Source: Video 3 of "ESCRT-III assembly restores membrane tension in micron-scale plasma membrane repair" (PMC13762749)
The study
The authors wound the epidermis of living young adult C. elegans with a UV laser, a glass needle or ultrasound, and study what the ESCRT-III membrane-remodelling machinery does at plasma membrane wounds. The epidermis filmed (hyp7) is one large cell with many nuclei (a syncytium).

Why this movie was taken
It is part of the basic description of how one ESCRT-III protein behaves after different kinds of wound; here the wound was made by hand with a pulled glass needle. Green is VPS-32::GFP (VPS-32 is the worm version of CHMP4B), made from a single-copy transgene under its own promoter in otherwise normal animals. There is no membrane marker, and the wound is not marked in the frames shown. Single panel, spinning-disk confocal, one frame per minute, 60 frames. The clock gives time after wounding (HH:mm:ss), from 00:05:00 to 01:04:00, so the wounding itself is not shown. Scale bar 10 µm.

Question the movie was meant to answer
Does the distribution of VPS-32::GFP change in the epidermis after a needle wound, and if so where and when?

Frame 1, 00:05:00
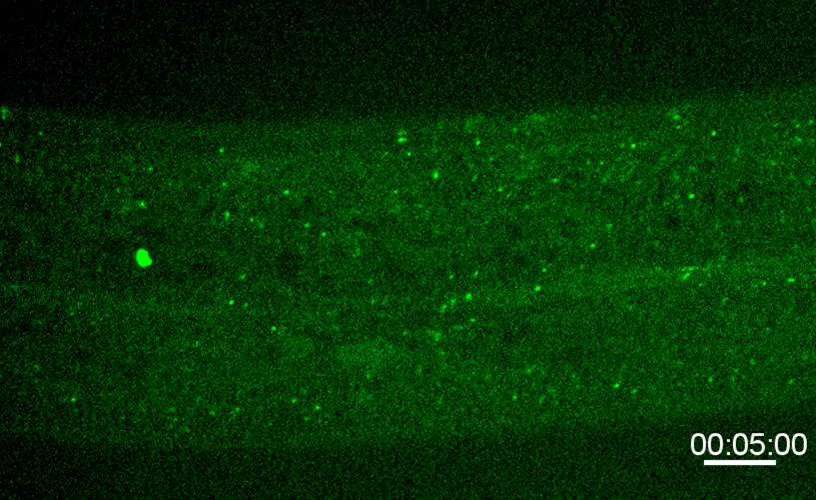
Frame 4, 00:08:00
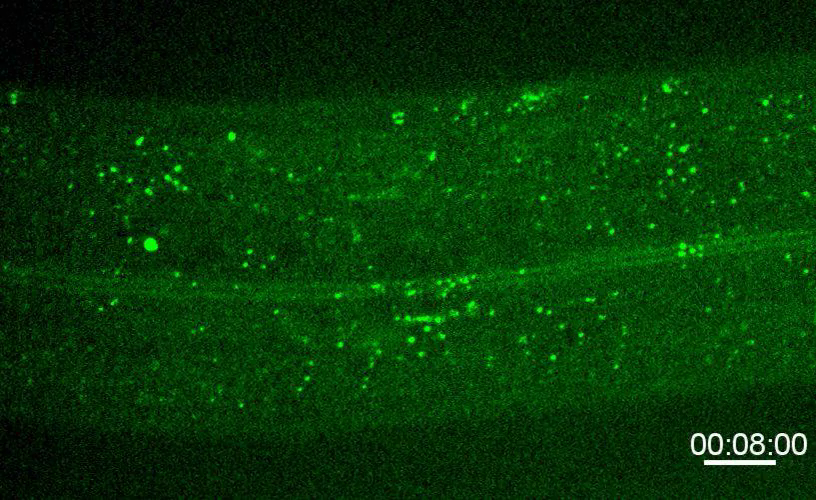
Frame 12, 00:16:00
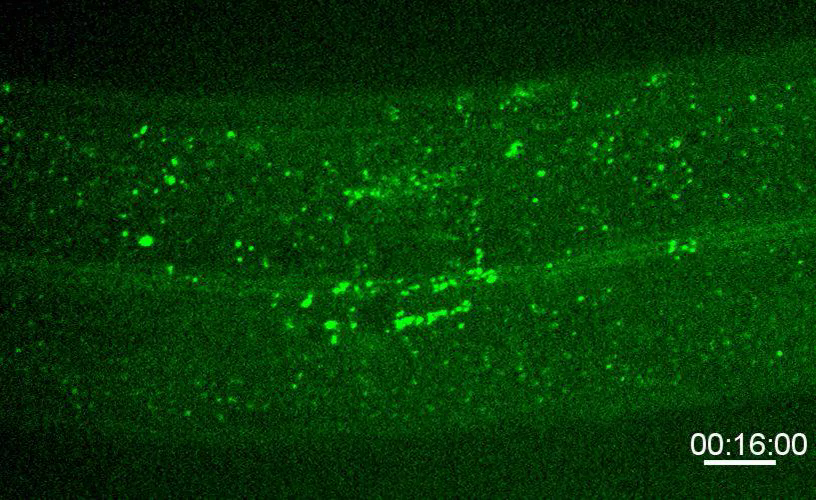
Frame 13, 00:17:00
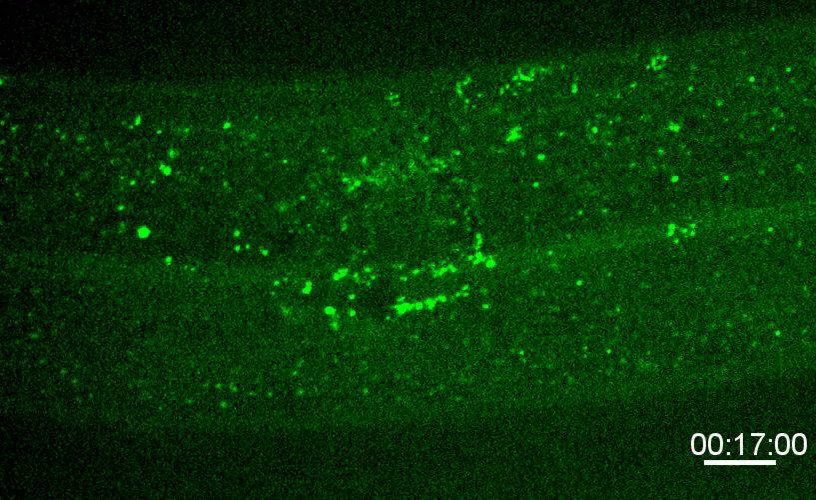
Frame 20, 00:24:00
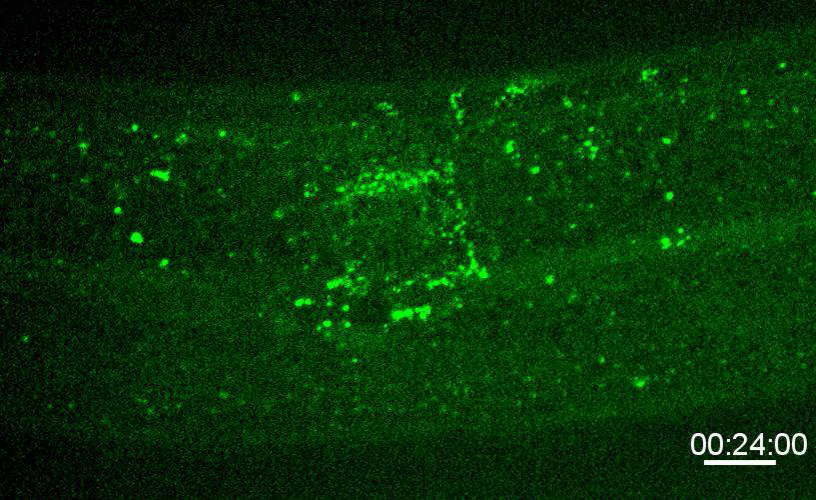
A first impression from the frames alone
The last side of the ring is foreshadowed by a faint streak about 20 minutes earlier. Seen: a short, faint streak running across the body axis is visible by about 5-6 minutes and can be followed through roughly frames 2-11, below the end of the faint longitudinal streak. Relative to the belt end, this is close to where VPS-32 puncta build the fourth side from about frames 24-29. The notes treated that side as open until then. Inference: much of the outline may be laid down in the first minutes as a weak template (torn membrane edge, fold or cytoskeletal border), with different sides amplified at very different rates. Progressive spread around the wound would be less likely. The streak is near noise level and its continuity through frames 12-24 is weak.

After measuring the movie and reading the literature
Early streak does not template the last wound side
In one needle-wounded worm skin cell, a short faint line of a membrane-repair protein is present near one side of the wound from the first filmed minute, but the dense band that later closes that side appears separately, about 1.6 to 2.8 micrometres nearer the wound centre.

Two tests decide this case and one cannot be run. The streak must be real: it is. It must lie under the later side: that came out against the reader. Whether it is torn membrane cannot be tested, since this movie has no membrane marker.

A needle wound gathers VPS-32 around it over half an hour. The reader proposed that the last side to fill was already sketched at five minutes. The streak is a 2.7 µm line across the body axis, 5-6 noise SD in successive averages and above 3.8 SD in every frame from 1 to 18. It survives the focus jumps. It dims near frames 19-20 and then brightens as an outer column of puncta.

The band that closes the side arises separately from frames 16-22 and peaks at x=367, against 355 for the original streak and 347 for its tracked end: 1.6 and 2.8 µm, either side of the reader's 2 µm limit. Early-late pixel correlation is -0.05, while the belt passes the same test at 0.35. The streak marks only a quarter of the side. So for this one side, the dense band is not the streak amplified.

I do not extend this to wounds in general. By profile peaks, a new inward band became dominant on 3 of 6 transverse sides in three movies: both sides here and the right side of Video 2. Video 6 right stays put, Video 6 left stays at 357 and gains an equal inner peak, and Video 2 left is mixed. More awkwardly, pixel correlation is near its best in place on all four laser-wound sides, including Video 2 right. That favours an early outline in laser wounds, though the Video 6 left pre-wound frame already correlates (0.25), and the other pre-wound controls were not run. The broader idea of an early outline is therefore open; this streak is poor evidence for it.

Chance is also open. Unwounded epidermis in Video 8 yields 4 similar objects in 24 windows, though shorter-lived, and dotted rows below the seam here fade without joining the rim. Video 7, the other needle movie, was only inspected by eye and shows no such streak.

The text read describes puncta progressively accumulating at the perimeter. Figure images could not be opened, so Fig. 1 E is unchecked. In the same tissue an actin ring is present by five minutes after laser wounding and then constricts (PMC7043892), so early borders are a known kind of event. I score this low: a real detail in one animal, whose proposed meaning is not supported.

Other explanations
1) Template amplified in place, as the reader proposed: about 20% for this side. For: the streak's own trace brightens about twofold; the original distance, 1.6 µm, is within the reader's limit; all 4 laser-wound transverse sides keep above-chance correlation in place (r 0.19-0.39, 2-5% of offsets better). Against: here r is -0.05, the inner band starts separately, and only about a quarter of the side is marked. The laser support is itself weak: the V6 left pre-wound frame already gives 0.25 with 1% of offsets better, and pre-wound controls for V6 right and both V2 sides were not run. 
2) Chance tubule, endosome or aligned puncta: about 25%. For: unwounded V8 gives 4 hits (3 distinct objects) in 24 windows of 909 µm²; frames 6-11 of this movie contain 3 such objects; dotted transverse rows below the seam in frames 4-9 fade without joining the rim (by eye). Against: V8 hits recur in at most 2 windows, about 100 s apart, while this lasts at least 16 min; none in V2 or V6 pre-wound frames. V8 windows are shorter (40 s), unregistered and from a bleaching experiment, so lifetimes are only roughly comparable. 
3) Focus change: under 5% as origin. The streak is present on both sides of the focus/position jumps, though focus may explain part of the dimming and brightening.

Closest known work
Nearest opened: PMC13762749, the source: same protein and movie, progressive perimeter accumulation; early partial lines not described in the text read. PMC7043892 (opened, passages): in laser-wounded hyp7, PIP2 domains reorganise, actin arrives in 2-4 min, forms a ring by 5 min and constricts; same cell and timing of an early border, but actin and laser, not VPS-32 and needle. Left as new: only that one VPS-32 streak outside a later dense side was present from 5 min, in one animal. PMC13374510 (abstract in search only, not opened): annexins immediate, ESCRT-III recruitment timed differently, human cells. PMC7855202 (not opened): review.

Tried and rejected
Whole-field registration: outlying tissue converges by about 20 px. Block-maximum line filter as null: 2-42% of blocks elsewhere matched, through bright puncta, so it does not isolate the streak. First V8 scan used a wrong pixel size, redone. A general outer-early, inner-late rule: dropped, 3 of 6 sides only. Not run: pre-wound correlation for V2 and V6 right; measurement of V7; a membrane marker in this movie does not exist. Offset nulls are approximate because neighbouring offsets are correlated.

